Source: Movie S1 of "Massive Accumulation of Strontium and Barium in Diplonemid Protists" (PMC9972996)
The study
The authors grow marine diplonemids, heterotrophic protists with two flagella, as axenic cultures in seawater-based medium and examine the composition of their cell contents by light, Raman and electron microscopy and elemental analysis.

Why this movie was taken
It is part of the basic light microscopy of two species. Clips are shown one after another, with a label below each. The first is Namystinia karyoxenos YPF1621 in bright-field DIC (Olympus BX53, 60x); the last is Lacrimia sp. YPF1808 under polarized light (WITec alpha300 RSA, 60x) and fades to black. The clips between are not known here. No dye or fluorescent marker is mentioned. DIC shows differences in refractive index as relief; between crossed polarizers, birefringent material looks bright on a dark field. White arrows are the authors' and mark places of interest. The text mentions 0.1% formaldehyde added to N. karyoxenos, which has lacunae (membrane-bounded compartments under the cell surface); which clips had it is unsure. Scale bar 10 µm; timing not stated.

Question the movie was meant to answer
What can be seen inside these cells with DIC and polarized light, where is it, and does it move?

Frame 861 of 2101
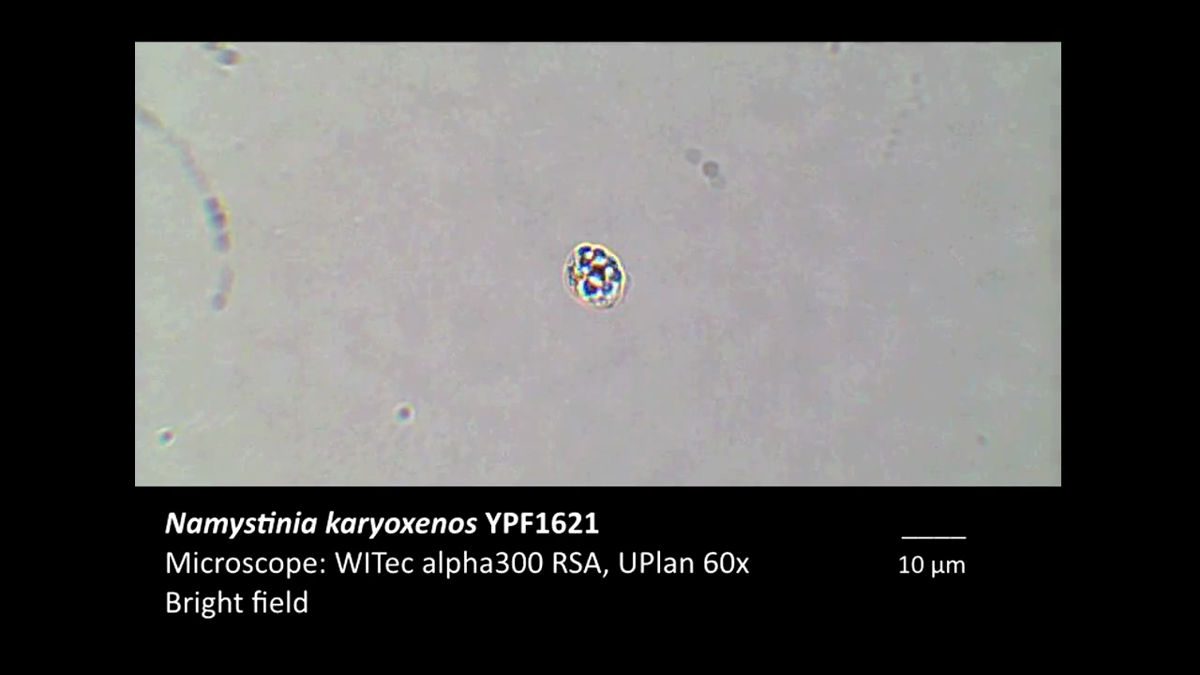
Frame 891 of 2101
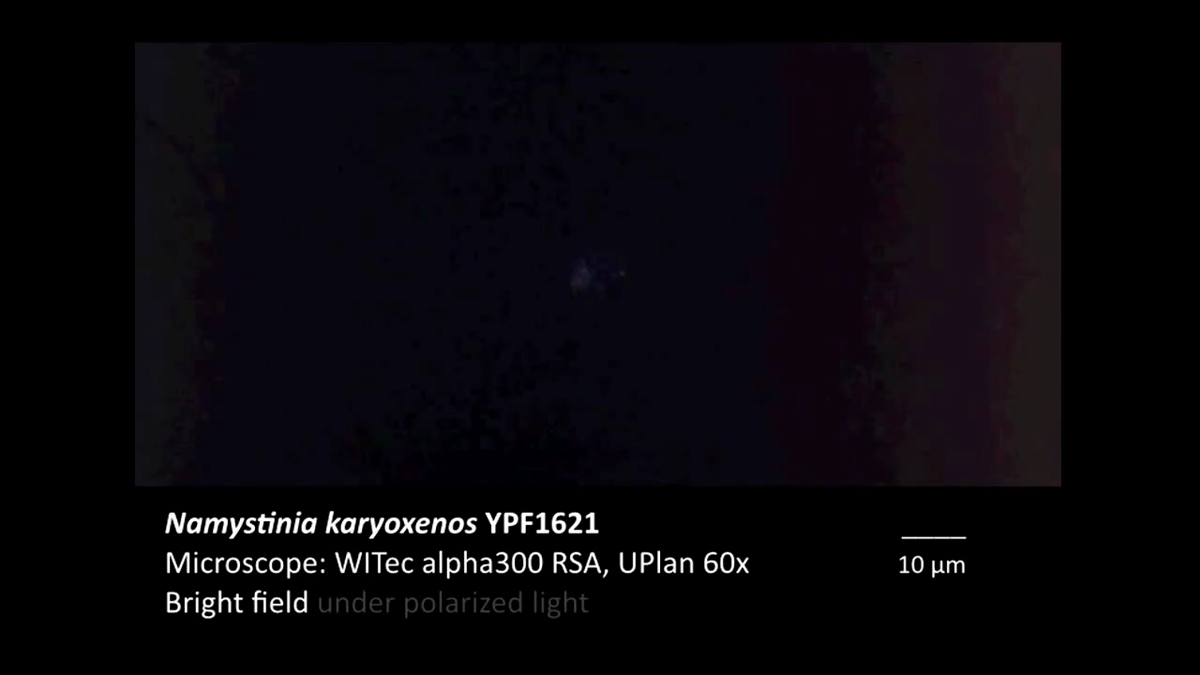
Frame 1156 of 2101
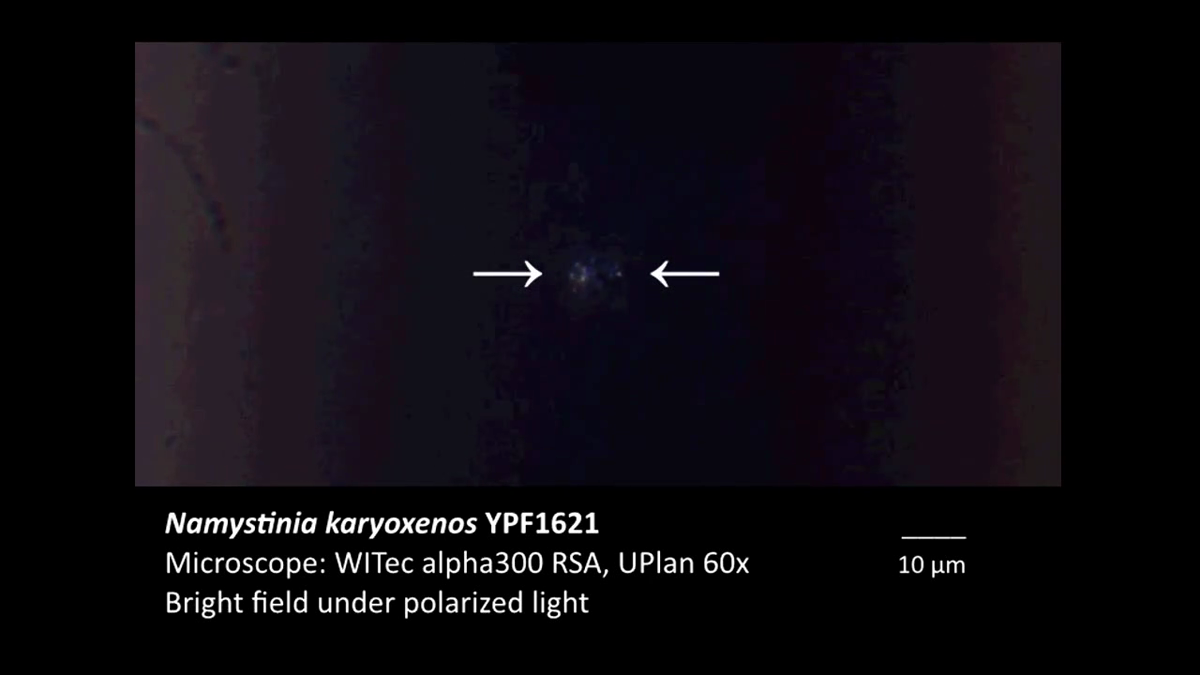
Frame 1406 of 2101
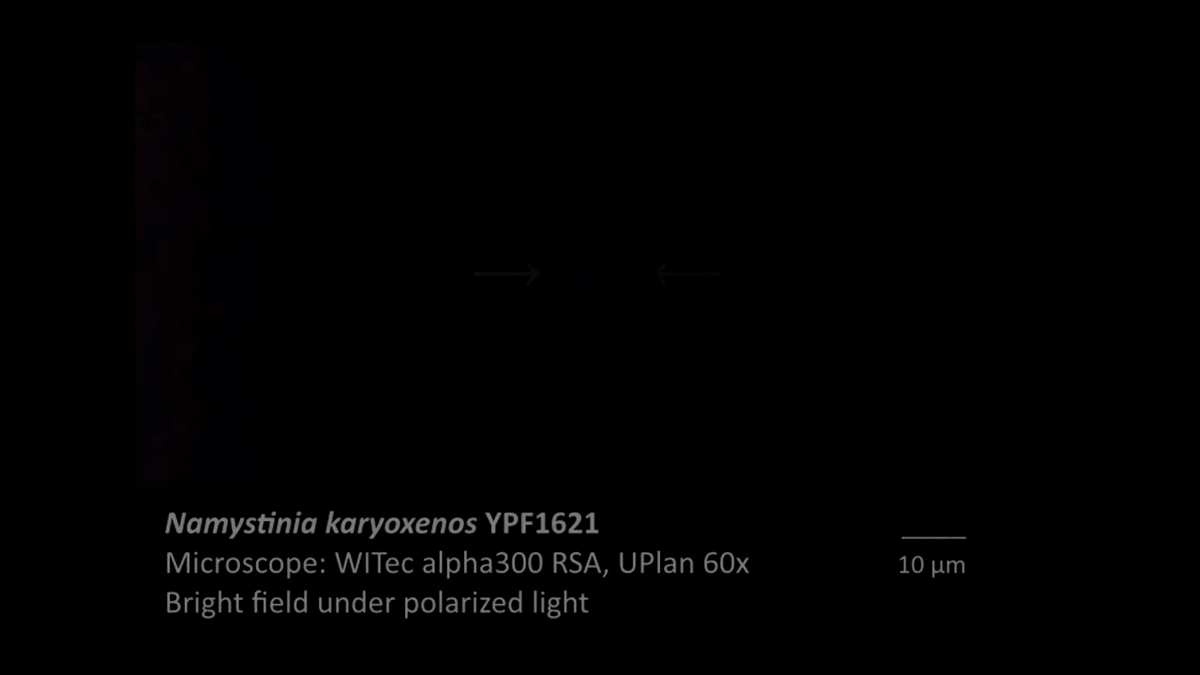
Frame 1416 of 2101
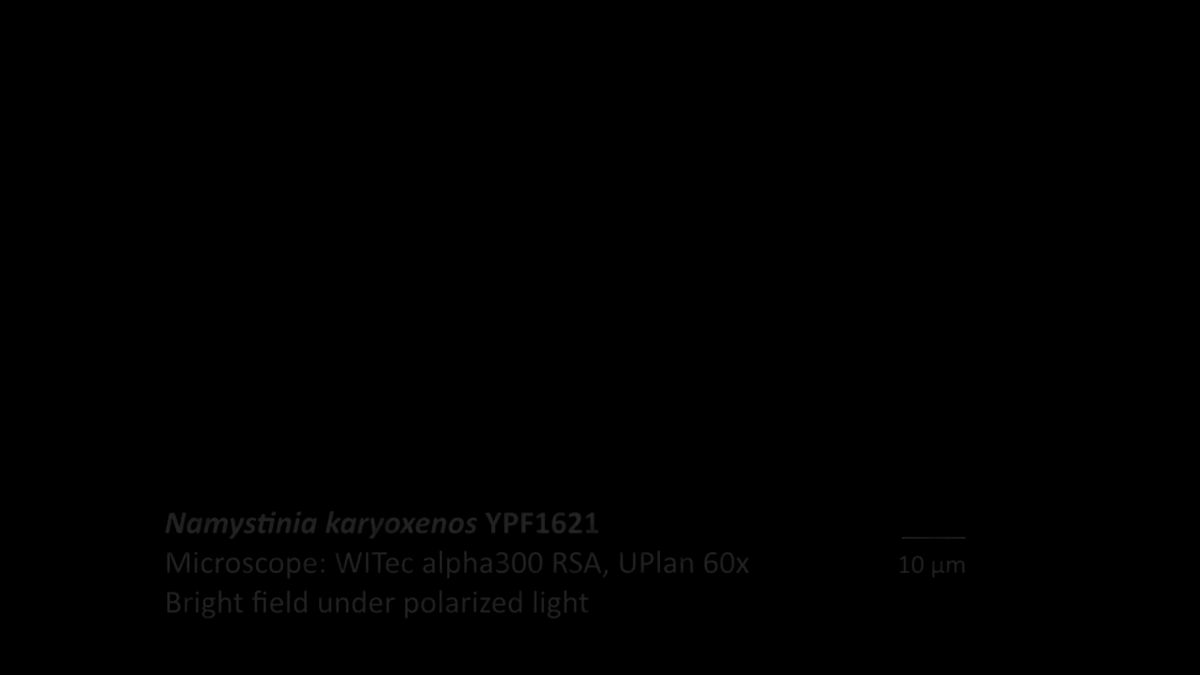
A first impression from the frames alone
Jiggling fine granules and twinkling birefringent points occupy the same pocket, suggesting freely tumbling crystals. Seen: the flank whose fine granules rearrange in bright field holds a cluster of sub-micrometre points between crossed polarizers, and their pattern differs at 954, 1073, 1156, 1252 and 1371 while the cell stays put. Known: a birefringent particle changes brightness as its axis turns. Inference: many small crystals are suspended in fluid behind a membrane rather than fixed in cytoplasm, so they may be grown or stored as a loose suspension. Focus jitter and compression noise are weaker alternatives. Clip speed and formaldehyde treatment are unknown.

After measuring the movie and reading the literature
Loose mineral crystals jiggle in cell-edge compartments
In the one cell of this marine protist filmed between crossed polarizers, tiny crystals in a pocket at the cell's edge move about and flicker, which the authors already report as Brownian motion of strontium-mineral crystals.

Namystinia karyoxenos is a marine flagellate that stores strontium sulfate crystals. The first reader saw fine granules jiggling in a flank pocket of one cell, and twinkling points between crossed polarizers, and proposed crystals tumbling in fluid.

What could not be tested comes first. Clip speed and formaldehyde treatment are unknown for this cell, no membrane is visible, and only one Namystinia cell was filmed in polarized light. Rotation could not be separated from translation: the one isolated spot I followed jumped between neighbours and brightened as it sharpened, as defocus would also give.

The observation is real in that cell (1 of 1). The cell drifts by less than 0.1 px, while grey levels in the left pocket vary almost four times more than in the droplets beside it. Between polarizers the same pocket is bright and variable. The two variability maps correlate at 0.61; only 1 of 71 rotations of one map did as well, though distant rotations reached 0.54. All 4 automatically found pocket peaks flicker (CV 0.23-0.42) and independently of each other, while the pocket's total varies by 7 %. At matched brightness the pocket varies more than twice as much as the rest of the cell, so neither lamp, focus nor compression is a good main cause; in the dimmest pixels the two are equal. The Lacrimia control is mixed: 3 of 4 bright objects are steady, but a faint crystal in a moving cell fluctuates about as much as the pocket after background subtraction. Granule motion also appears in a second Namystinia cell in DIC.

The interpretation is partly supported. That the particles are loose crystals in a lacuna is what the paper says: 'small birefringent particles moving fast by Brownian motion', most prominent in enlarged lacunae following formaldehyde, and 'fast-moving light-polarizing celestite crystals in lacunae' in the movie legend. FIG 1G appears, by eye, to show this same cell, with celestite mapped at both moving sites, and TEM shows crystals inside lacunae. FIG 3, FIG 5 and FIG S4 agree on strontium mineral in this species. That the crystals tumble, and that untreated cells grow or keep them as a loose suspension, is untested; formaldehyde may have made the room.

The finding is therefore sound but already in the source paper. The additions are small: measured overlap of motion and birefringence, independent flicker, and the probable match of the movie cell to FIG 1G.

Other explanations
1. The flicker is only translation, including through the focal plane, without rotation: not excluded, about 25 %. For it: the right-hand spot brightens as it sharpens (r = -0.63) and its position jumps between neighbours; its integrated signal also changes (CV 0.31), which fits either.
2. Common focus, lamp or stage drift: about 2 %. Against: pocket total CV 7 %, independent points, drift below 0.1 px.
3. Compression noise as the main cause: about 4 %. For: the dark field is visibly blocky and a faint Lacrimia point also fluctuates. Against: at matched brightness the pocket varies more than twice as much as the rest of the cell, and the same pocket moves in bright field.
4. Active stirring by flagella, streaming or endosymbiotic bacteria: about 5 %, not tested directly. Against: still cell body, celestite Raman signal at both sites.
5. Scattered light from refractile granules and not birefringence: about 4 %. Against: large refractile droplets stay dim. No analyser rotation was filmed.
Rival 1 is compatible with the best explanation, so these do not sum to 100 %.

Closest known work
Nearest, opened: PMC9972996, the source: same movie, same organism, same conclusion. Left as new: only the measurements (overlap of motion and birefringence, independent flicker) and the by-eye match to FIG 1G, in 1 cell.
PMC11819609 (opened by word search, no match for Brownian, moving or rotat): its abstract describes birefringent guanine particles in vesicles of Phacotus; different mineral, no motion passage found.
PMC7824393 (opened by word search, no match for Brownian, moving or polarized): Raman of guanine pools in Desmodesmus.
PMC3114833 (search entry only, not opened): strontium-bearing barite crystals in the tip vacuole of Closterium moniliferum; nothing on motion in the entry.
PMC4038436 (search entry only, not opened): Brownian-like particles in banana cells, attributed to bacteria.

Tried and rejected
First crop missed the cell and was repeated. The first Lacrimia control picked caption pixels and was discarded, then redone. Tracking one isolated spot failed: it jumped between x 612 and 619. The P value of the map correlation was dropped because pixels are autocorrelated, and replaced by map rotation. Hand-placed points were replaced by automatic peaks and brightness-matched pixels. Ten searches found nothing closer than the source (32 and the source itself).

